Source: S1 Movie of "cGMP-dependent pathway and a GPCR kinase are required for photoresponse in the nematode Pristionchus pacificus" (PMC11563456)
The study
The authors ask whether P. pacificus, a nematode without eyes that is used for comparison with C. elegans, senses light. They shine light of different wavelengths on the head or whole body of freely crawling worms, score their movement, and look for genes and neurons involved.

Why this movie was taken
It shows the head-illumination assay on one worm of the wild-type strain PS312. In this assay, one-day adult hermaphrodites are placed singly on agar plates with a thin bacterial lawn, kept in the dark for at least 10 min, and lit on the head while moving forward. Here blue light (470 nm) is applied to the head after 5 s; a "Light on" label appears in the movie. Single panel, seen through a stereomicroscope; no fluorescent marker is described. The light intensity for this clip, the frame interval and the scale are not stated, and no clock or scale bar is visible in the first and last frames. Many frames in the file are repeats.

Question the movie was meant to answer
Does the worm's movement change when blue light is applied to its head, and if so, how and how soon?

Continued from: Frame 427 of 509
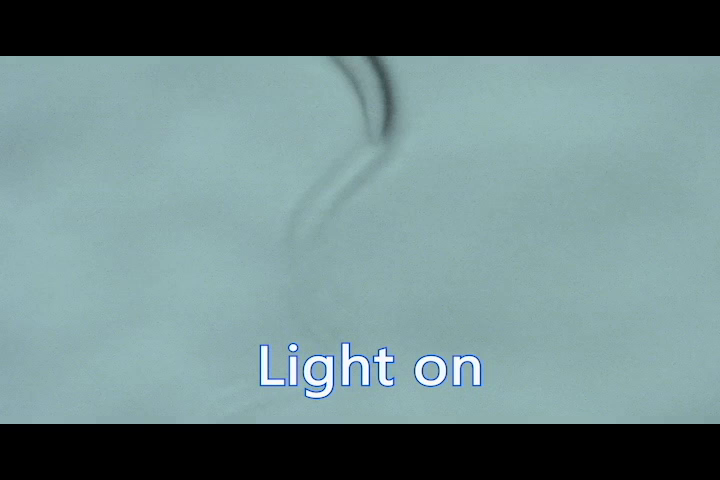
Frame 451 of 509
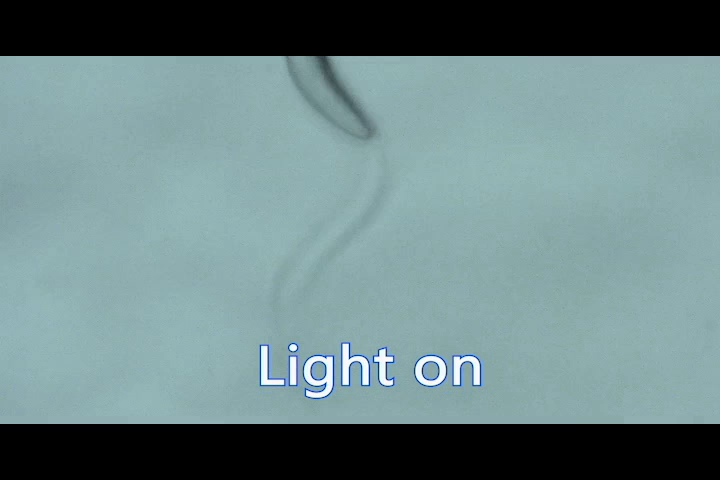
The worm is still backing away throughout this interval. The nose stays at nearly the same place in the field only because the plate shifts the other way. Measured against a bend in its own track, the nose withdraws by somewhat more than a body width, leaving a fresh curved stretch of track ahead of it. The last new image still shows the nose drawing away from the track, and the frames after it repeat that image, so their stillness is no sign of a pause.

The pharynx region straightens, then bows gently the opposite way, with the nose tip now angled off the fresh track. The straightening fits a head drawn back along the body's path. The new bow is probably a body bend carried headward by the reversal wave, since it appears while backing continues undiminished. An active head bend is less likely but cannot be excluded with so little of the body in view. In C. elegans, long reversals often end in deep turns of the head [PMC3614513], but no such turn has been made here, and the backward command shows no sign of fading.

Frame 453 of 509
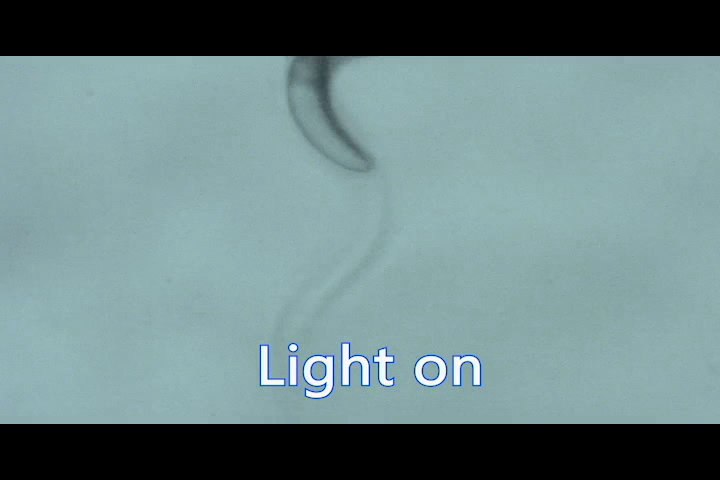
The worm is still backing in this brief step, although its head moves forward in the field. Track and nose both shift the same way, but the track shifts farther, so the nose withdraws by about a quarter of a body width relative to it. The experimenter has most likely moved the plate to bring the head back into view, and the apparent advance is not renewed forward locomotion.

The shift brings the neck and the start of the dark intestine back into view, showing that the gentle bow of the pharynx region is the front part of a deep C-shaped bend. Its shape near the nose has barely changed, so the head seems not to have curled further. This favours a body bend carried headward by the reversal wave over an active head turn. With no measurable break in the withdrawal, the premotor circuit probably remains in its backward state.

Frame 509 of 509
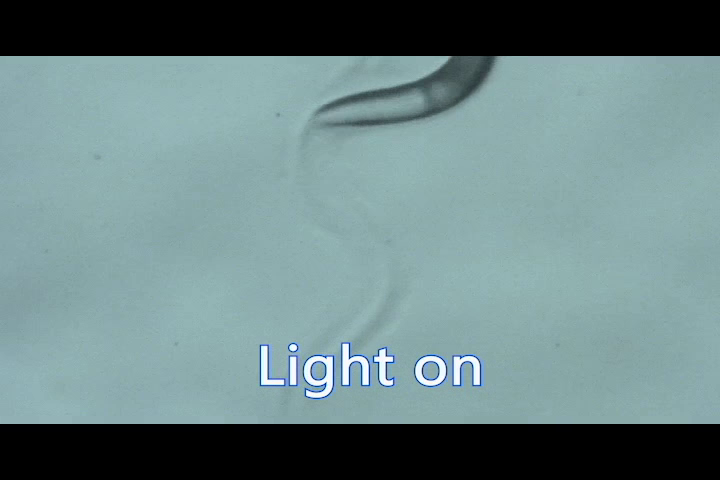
The worm keeps backing and is still withdrawing until the last new image of the movie. Corrected for plate shifts, nose and front of the intestine retreat by roughly one pharynx length, with no forward step. The pace eases partway through and then picks up again, without a halt.

The deep C-shaped bend stays almost fixed on the agar as a curve in the fresh track. The head slides back around it and the pharynx region ends nearly straight. The bend was therefore carried headward by the reversal wave, so the head was passively following the path of the body rather than starting an active turn.

The backward command, probably AVA-like, has thus outlasted the one pause that followed the head swing, with no sustained forward crawling since the first reversal, which began about three seconds after the label. By the same timing assumption, about twelve seconds of marked light have passed. Continuing light drive through head sensory neurons is the likeliest cause, but one worm, with no light-off period or unlit control, cannot exclude heating or spontaneous reversal.

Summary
A nematode crawls by passing dorsoventral body-wall muscle contractions tailward for forward travel or headward for backing. In C. elegans, competing premotor interneurons choose the direction, and comparable circuitry probably acts here. Taking the label (first shown at frame 145, one frame after the field brightens) as the stated 5 s and playback as uniform, the worm crawled forward throughout the 0–5 s baseline, at about one body width per second. Its head swung to alternate sides and its bends stayed nearly fixed on the agar as the body slid through them.

Under the light, forward crawling and head bending continued for more than a second, but at about half to two-thirds of the average baseline pace. Progress then almost stopped for about a second (frames 196–229), and backing began near 8 s (about frame 230), soon faster than the forward crawl. The worm withdrew further, slowed and swung its head roughly 90 degrees by about 10 s (frame 299). It paused for just under a second and resumed backing near 11 s (about frame 325). From then on it backed without a measurable halt until the movie ended at about 17.5 s. Light-driven sensory signals probably tipped and held the circuit toward backward drive, though no neuron was observed.

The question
Yes for this worm: after blue light reached its head, forward crawling slowed, stalled and gave way to prolonged backing with one pause. Frames 1–143 show forward baseline, and frames 145–181 show slower forward crawling without reversal. The switch falls near frame 230, just under 3 s after the label. Withdrawal against agar specks or the worm's own track is measurable from about frame 230 to 275 and from 325 to the end; the track ahead of the nose in frame 509 supports it.

The movie shows the change clearly but answers cause only partly. It has one worm, no unlit or other-wavelength control and no light-off period, so spontaneous reversal or heating remains possible. The frame rate is not stated, which limits the timing, and a large plate shift coincides with light onset.

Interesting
1. Head swings stopped being prominent during sustained backing; the pharynx region mostly followed the body's path, and the clear swing came as backing slowed. In C. elegans, gentle head touch evokes backing with suppressed head movements, coordinated by tyramine, and usually followed by a deep head bend [PMC3614513]. A similar link here is a guess, with moderate confidence in the pattern. Test: track head angle in many worms, including tyramine-deficient mutants.

2. Crawling slowed before it reversed, and the later head turn did not lead to sustained forward crawling; backing restarted after one pause. Light may first weaken forward drive and then engage backward drive, and continuing light may re-trigger withdrawal, or the backward state may sustain itself. I am confident of the stall and the restart, less so that the first slowing exceeds baseline variation, and not of their cause. Test: measure speed at onset in many worms, switch light off at the stall or during a pause, and image calcium in backward-command neurons.

3. Repeated plate shifts before the light triggered no visible reversal, including one about three-quarters the size of the shift at light onset. Vibration may be too weak, or the worm habituated; this also makes handling a less likely cause of the later reversal. Confidence is low to moderate. Test: give calibrated plate shifts or taps in darkness, with and without light.

